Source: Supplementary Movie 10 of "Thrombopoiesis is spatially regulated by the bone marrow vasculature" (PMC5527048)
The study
The authors image megakaryocytes, the large bone marrow cells that produce blood platelets, in mice. They combine live two-photon microscopy, light-sheet imaging of whole cleared bones and computer simulations to examine where these cells lie relative to vessels and bone, and whether they move.

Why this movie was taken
It is part of the tests under increased platelet demand. A wild-type mouse was made thrombocytopenic (short of platelets) with an injected anti-GPIbα antibody; the paper's live imaging was done about 3.5 days later, in skull marrow of anaesthetised mice. Green: megakaryocytes and platelets (injected anti-GPIX derivative). Red: blood vessels (anti-CD105 and dextran). After a title card, two recordings are shown: first a megakaryocyte described as vessel-associated, then one described as non-vessel-associated. A clock, apparently h:min:s, is printed; the last usable frame reads 3:28:28. The scale bar length is not stated for the movie (20 µm in the related figure), nor is its frame interval (methods give 1 or 12 frames per min).

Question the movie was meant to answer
What do individual megakaryocytes do over several hours, in position and in shape, when platelets have been depleted?

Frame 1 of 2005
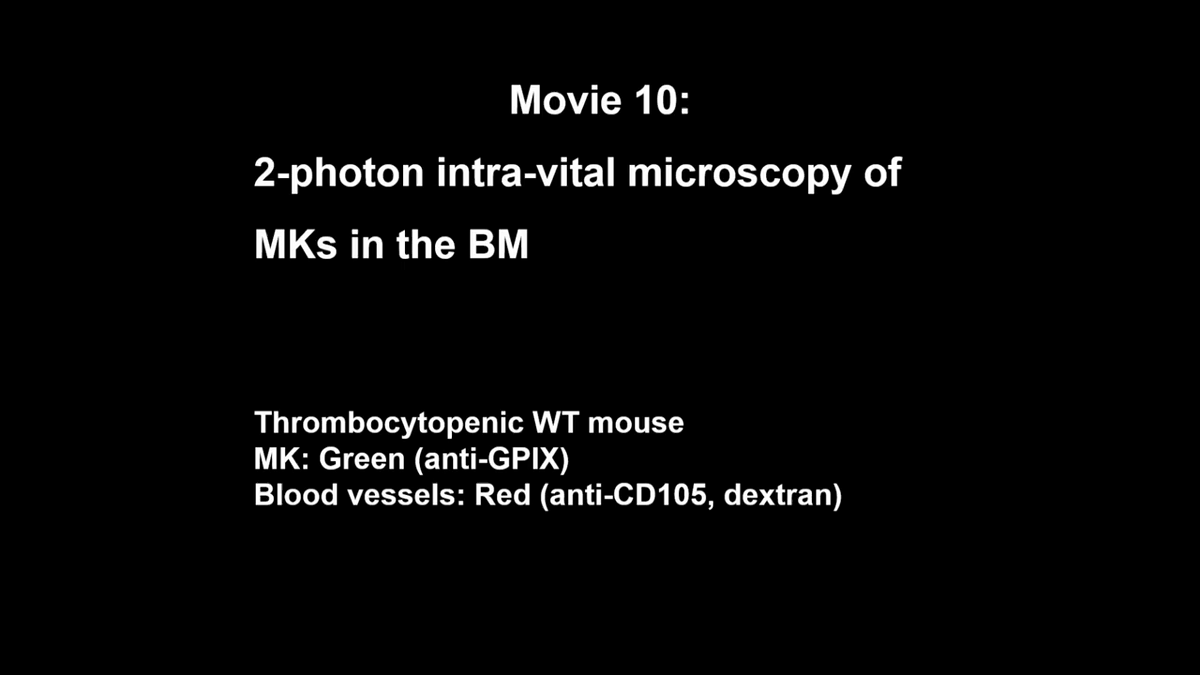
Megakaryocytes are giant, polyploid marrow cells that build platelets. A mature one fills with an internal membrane reserve, the demarcation membrane system, and in other work it pushes microtubule-driven proplatelets, or broader protrusions that lack microtubule bundles [PMC6211653], through the wall of a sinusoid, from where the material goes on to form platelets. Sinusoids are wide, thin-walled vessels whose endothelium carries CD105 (endoglin), so anti-CD105 marks the wall while dextran fills the plasma. GPIX belongs to the GPIb-IX-V receptor, which is found only on megakaryocytes and platelets, so the anti-GPIX label outlines the cell surface and anything it sheds.

Antibody against GPIbα clears circulating platelets. Fewer platelets bind less thrombopoietin, so free hormone would be expected to rise and expand megakaryocytes and their precursors, although GPIbα itself supports thrombopoietin production by the liver [PMC7958461], so the rise may be blunted here. About 3.5 days later the marrow is probably rebuilding its platelet supply. An older model holds that megakaryocytes mature near bone and then migrate to vessels. If demand is met that way, a cell away from a vessel should travel toward one; if cells already sit close enough, they should stay put and change mainly in shape, perhaps by extending proplatelets.

This opening card shows no tissue yet. It confirms only a thrombocytopenic wild-type mouse and the two labels, so the state of the cells cannot yet be judged.

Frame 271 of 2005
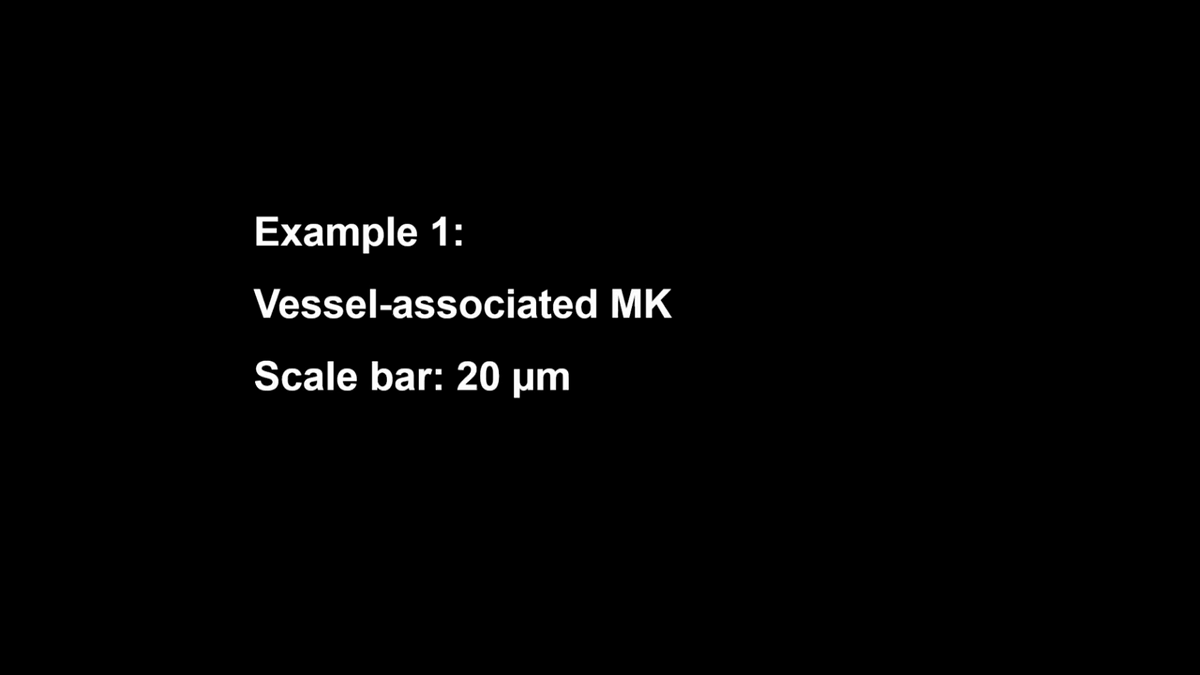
No tissue is visible yet, so nothing can be said about how the marrow behaved over this interval. The card does tell us that the first megakaryocyte is classed as vessel-associated, and it gives the scale bar as 20 µm, roughly the width of a smaller mature megakaryocyte, so displacement can be judged in cell diameters.

A cell already touching a sinusoid has no distance left to cover before it can release platelets. In other work, such cells push protrusions between or through endothelial cells into the lumen. If this one is answering the platelet shortage, its body should stay anchored at the wall while its GPIX-labelled surface reshapes on the vessel side. Sliding along the wall would instead suggest real motility. A cell that does neither may simply be immature or between bouts of release, since contact with a vessel does not by itself prove that platelets are being made.

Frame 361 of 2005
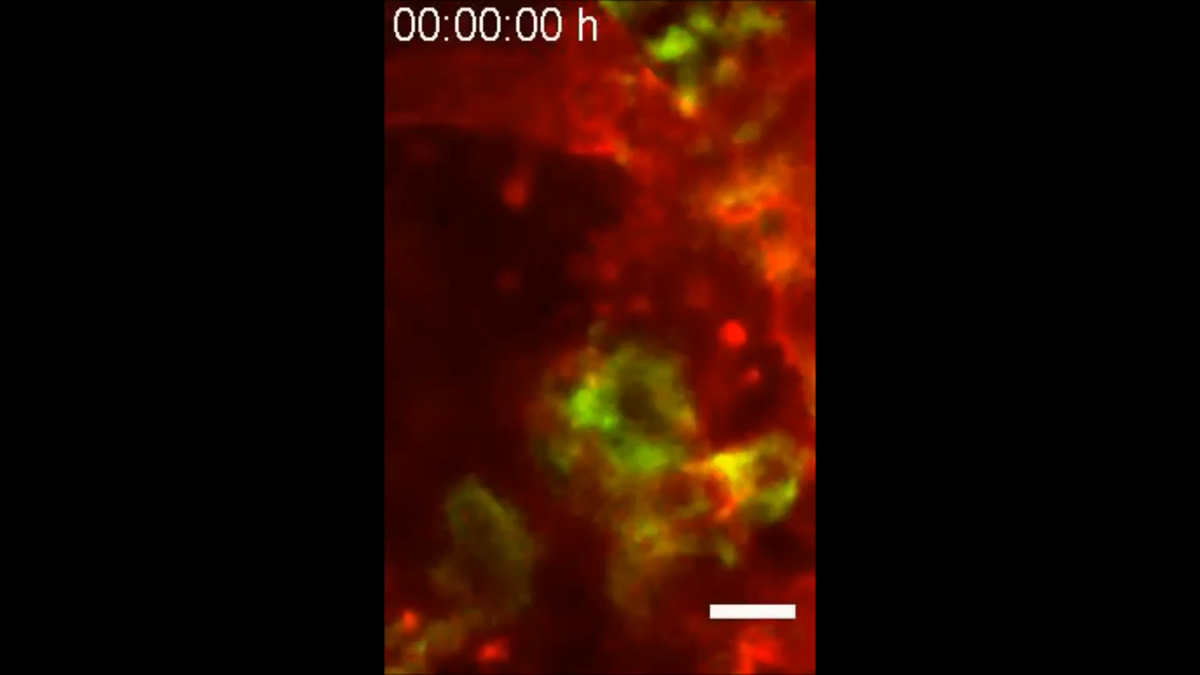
The marrow under platelet demand holds several megakaryocytes at the start of the clock, so this is the baseline against which movement and reshaping can be judged. The most conspicuous one, mid-field, is about 35 µm across by the 20 µm bar, a size that fits a polyploid, fairly mature cell. Its anti-GPIX label surrounds an unlabelled core, probably the lobed nucleus, and is patchy rather than a thin rim. That could reflect folded surface, or antibody reaching the demarcation membranes, which open to the outside.

Sinusoidal space, marked by CD105 and dextran, runs broadly above and along one side of these cells. GPIX and vessel signals overlap at several borders, most strongly at the smaller labelled cell beside the central one, which suggests close contact, though overlap in depth could look the same. Small GPIX-positive bodies near the upper vessel may be fragments or parts of another megakaryocyte. One still image cannot show whether any cell is releasing platelets.

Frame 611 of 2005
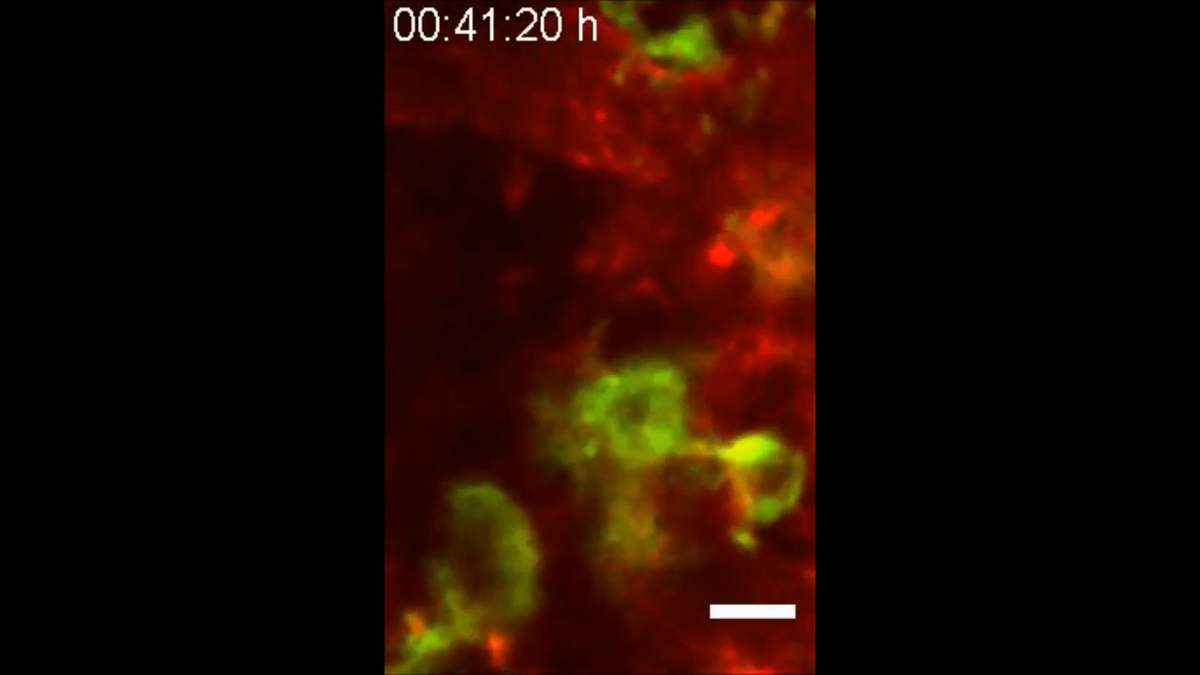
The central megakaryocyte stays anchored while its membrane rearranges. Over 41 minutes its body shifts by no more than about 3 µm, within what slight tissue drift could produce, and its thin upper process keeps its place. The concentrated GPIX patch on one flank persists for about 28 minutes, then gives way to a more even ring around a smaller unlabelled core. Surface folds or demarcation membranes may be redistributing, though a small focus change could also alter this outline.

The smaller neighbour remodels faster: GPIX-rich material appears along its outer side at about 21–35 minutes and then leaves view, and a thin strand toward the central cell now meets a bright swelling. This could be a protrusion, but neither its origin nor platelet release is established. Meanwhile a small, strongly labelled body, possibly a dextran-loaded phagocyte, appears to move away, so the marrow is not simply static. The GPIX pieces near the upper vessel resolve into a ring by 28 minutes, favouring part of another megakaryocyte over loose fragments.

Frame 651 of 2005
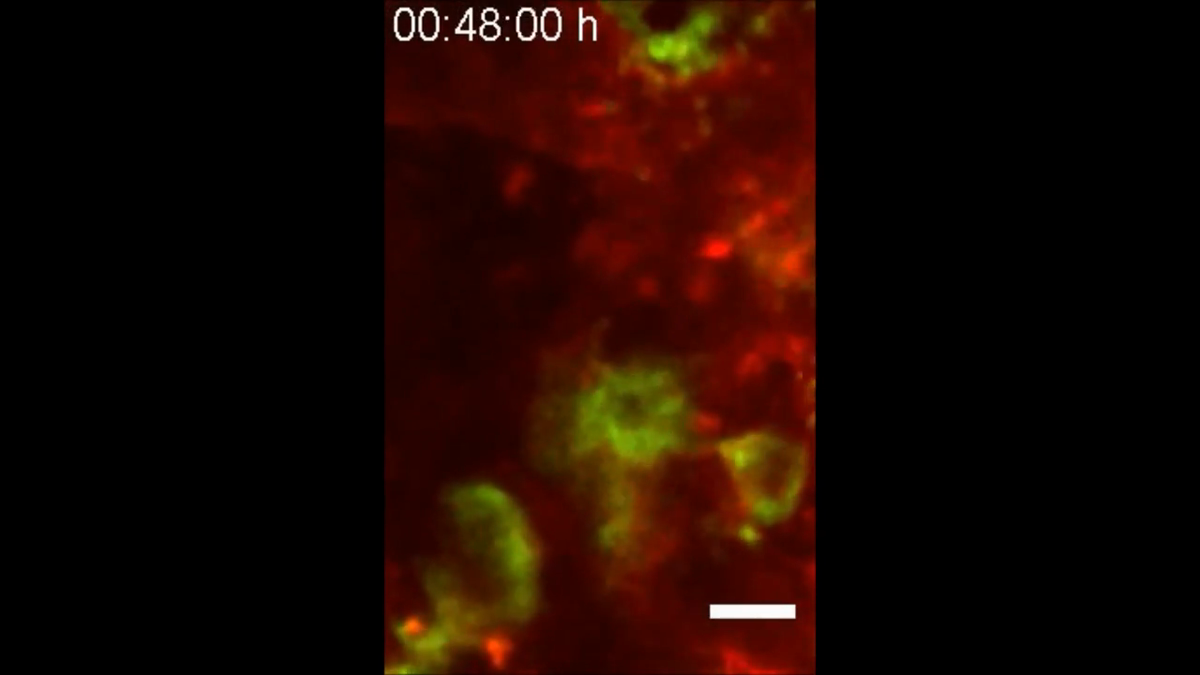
The smaller neighbour appears to lose a large piece of GPIX-rich material, while the central megakaryocyte keeps its place and its ring around an unlabelled core. The swelling at the strand's end, roughly 10–14 µm long, rounds up by 42:40 as a second lobe appears beside it. By 44:00 both are gone, and a strongly labelled body lies about 15 µm away at the edge of the field. Only thin, broken GPIX pieces remain farther along that edge at 45–46 minutes, and later just specks.

A jump that large within 80 seconds is far too fast for megakaryocyte crawling. It fits a fragment pulled away by sinusoidal flow, and in other work such large pieces divide into platelets downstream. However, the departing body might not be the same one, and a passing platelet clump or a piece from another megakaryocyte could look similar. The neighbour's ring and the strand persist, so the swelling was probably mobile cargo or a temporary bulge, rather than a stable end of the strand.

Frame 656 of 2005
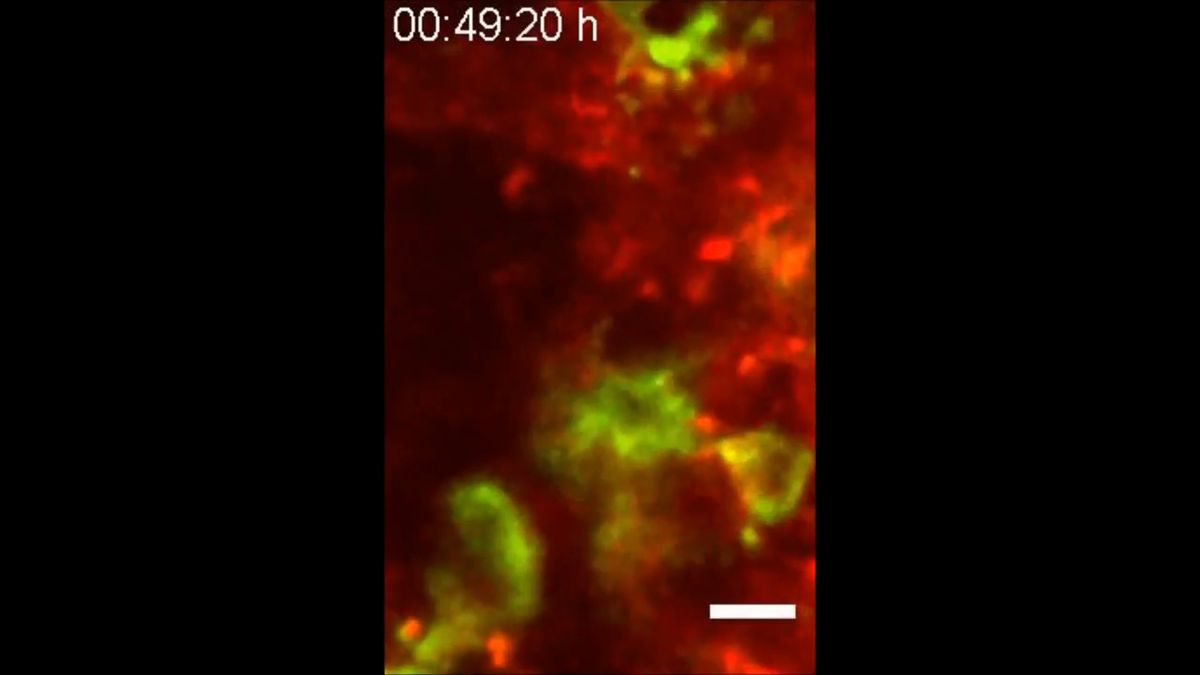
The megakaryocytes hold their positions over these 80 seconds, and the neighbour shows no further large loss after the apparent release a few minutes earlier. Its GPIX-labelled ring, the strand toward the central cell and a small bud on its far side all persist. The last GPIX specks along the nearby edge fade from view, as expected if loose pieces had been carried off, and no new swelling forms on the strand. If that departure was a release, it took only part of the cell, leaving a body that could release more.

The central cell's ring looks more ragged and its unlabelled core less distinct, while its lower extension becomes broader and hazier. Membrane folds may be shifting, but GPIX and vessel signals brighten together across the field, so a small change in focus or signal level is likelier than new receptor or faster vessel filling.

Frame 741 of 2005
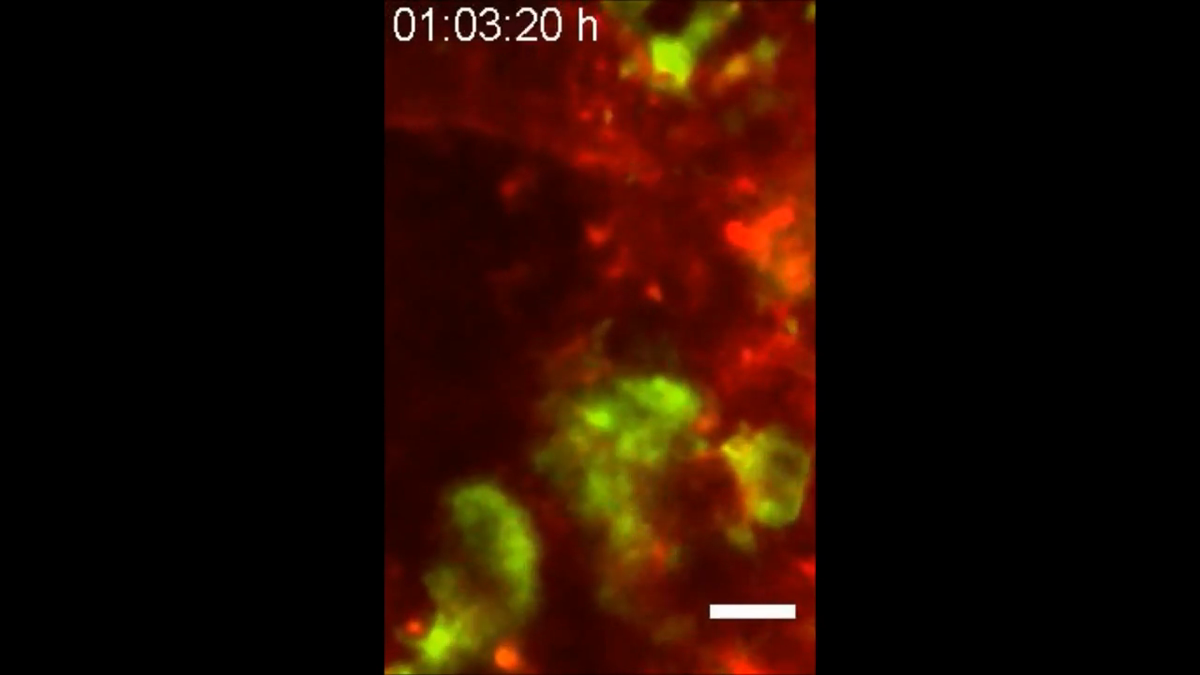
The central megakaryocyte reorganises its membrane while staying anchored, its body and thin upper process holding position through these 14 minutes. Its GPIX ring sharpens around the unlabelled core at about 53 minutes, but the wall and the other megakaryocytes change in the same step, so that is probably a new optical depth. The next change is more likely real: between about 56 minutes and 1:00, with the surroundings steady, the label gathers into a cap on one side and a separate patch on the other, and the core is progressively obscured. By 1:03 the lower extension is more strongly labelled and continuous with the body for about 25 µm, with little gain in length. Membrane may be feeding into an existing protrusion, perhaps an early step toward a proplatelet. This brightening follows another small depth step at 1:01, so a tilt or focus change could mimic it, though the elongated megakaryocyte nearby largely keeps its outline.

The smaller neighbour keeps its ring and strand. GPIX-rich pieces nonetheless reappear along the nearby edge at 51–56 minutes and leave again, without obvious shrinkage of that cell. This weakens my earlier release reading: the material may be passing platelets or another cell at the border.

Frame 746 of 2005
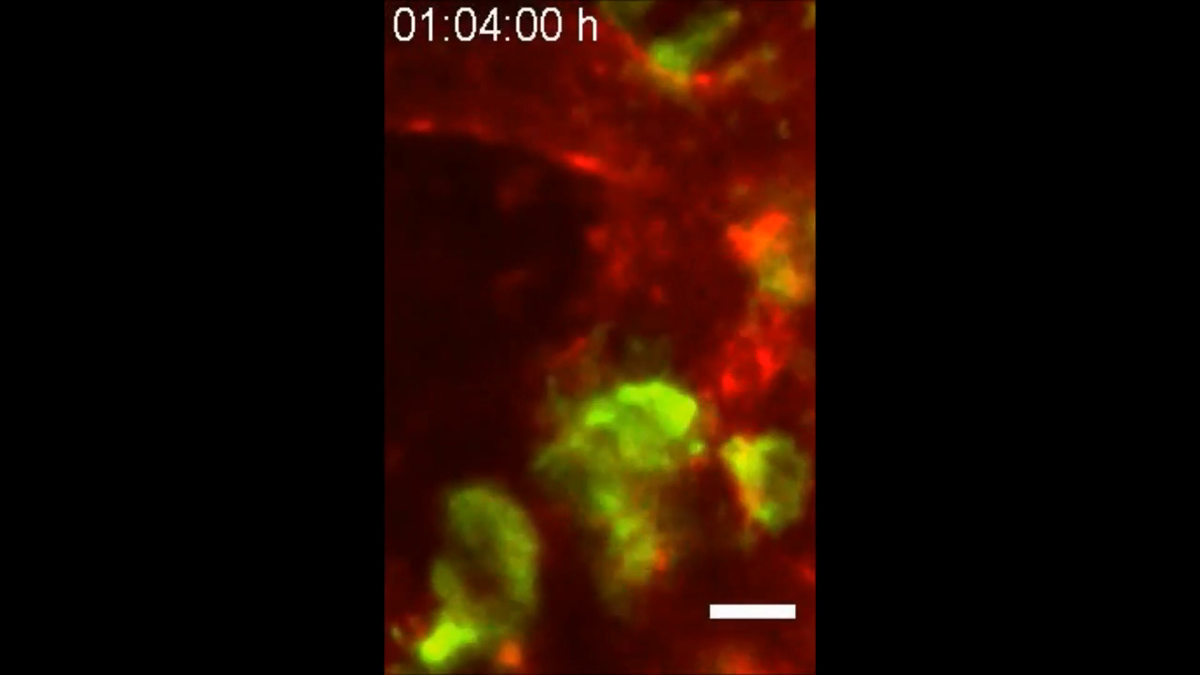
The megakaryocytes stay where they were, and most of what differs 40 seconds later is probably a new optical depth through the same marrow rather than cell behaviour. Unrelated structures change together in one early step and then hold: the sinusoid wall sharpens into a thin CD105/dextran line, small vessel-labelled bodies fade, and the elongated megakaryocyte now shows a hollow oval around an unlabelled core. The upper megakaryocyte turns from a compact patch into a narrow profile lying along the vessel wall.

The central cell's GPIX cap becomes more continuous and angular, but membrane flow need not explain this, since a tilted slice through a folded, lobed cell would look similar. Its lower extension persists without clear lengthening, so it is likely a real part of the cell. That the elongated cell also changes now weakens my earlier idea that membrane was feeding into this extension, because depth shifts could account for it. No platelet release is evident.

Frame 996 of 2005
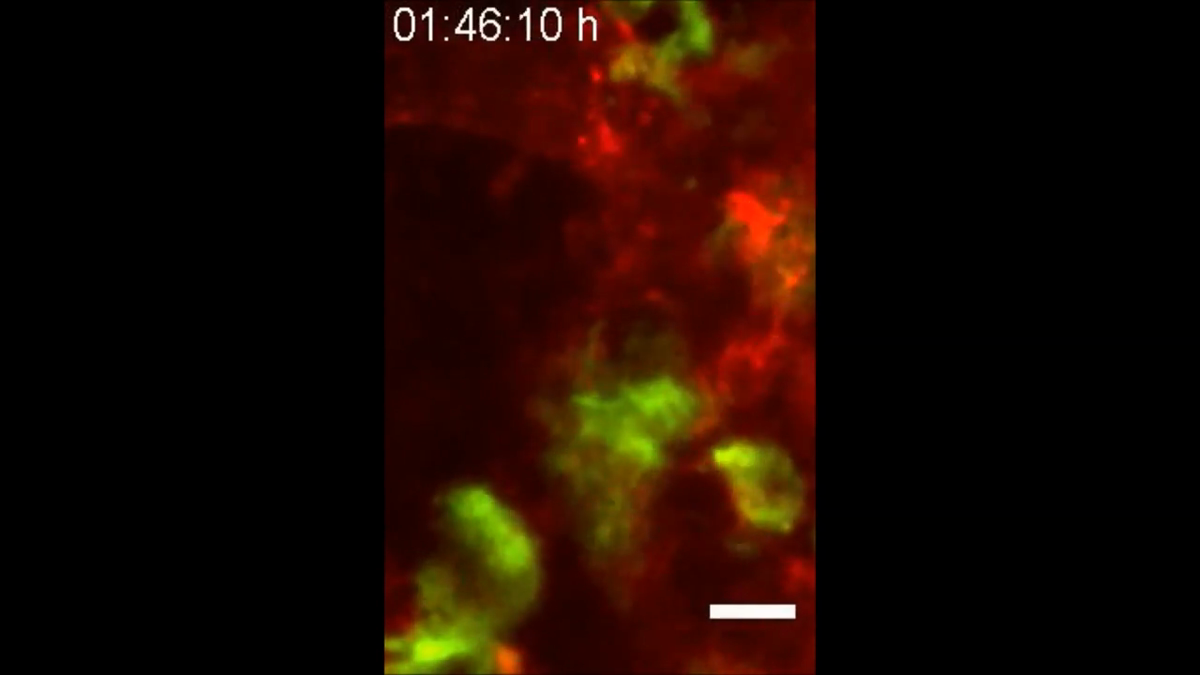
The central megakaryocyte remains anchored and reworks its membrane locally, neither travelling nor extending a growing proplatelet. Over 42 minutes its body shifts by less than about 3 µm. Its sharp GPIX cap fades at 1:11, 1:25 and 1:46, each time along with the crisp sinusoid wall, and both return in between. The cap is therefore probably a stable fold seen at one depth, which supports the focus explanation.

The lower extension varies even when the wall is sharp: a dense GPIX rod, roughly 12 µm long, appears inside it at 1:18, the label is smoother by 1:32, and it is concentrated near the end at 1:38. Membrane may be shifting within it, though small tilts remain possible. It gains no length and is, if anything, slightly shorter, so it does not look like an elongating proplatelet.

The smaller neighbour keeps its ring and site. GPIX specks near it at 1:11 are gone by 1:18, probably passing platelets or fragments of unknown origin.

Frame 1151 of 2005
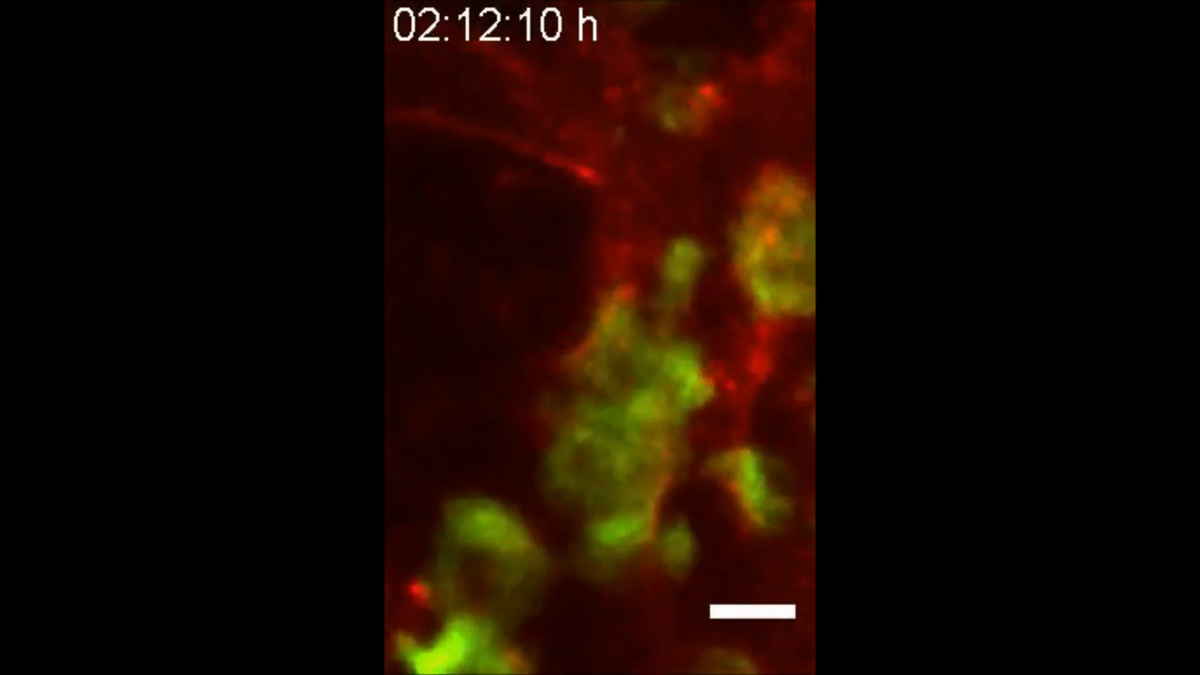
The central megakaryocyte now has a thick process reaching from its body into the dextran-labelled space, the best sign so far that it is reshaping toward the vessel while staying in place. A faint GPIX lobe rises above the cell from about 1:54 and arches over a dimmer zone by 2:00. Within 40 seconds, by 2:02:50, it is replaced by a rounded body nearer the right-hand megakaryocyte, with the surroundings unchanged, so the membrane itself was probably redistributed. A knob then persists there, and by 2:12 it joins the cell by a stalk, the whole about 20 µm long and 8–9 µm wide. This is thicker than a typical proplatelet shaft and closer to the large protrusions that other work found entering marrow sinusoids, driven by fusion of internal membrane with the cell surface [PMC6211653]. No release is seen.

The apparent size of the cell is less trustworthy. Whole-field depth steps occur at 2:06 and 2:12; at the second the sinusoid wall sharpens, the right-hand cell fills out to about 35 µm, and the small neighbour narrows, so depth probably accounts for much of the central cell's apparent enlargement. The upper GPIX material condenses into lobes by 2:02 and then fades, which could be fragmentation or depth.

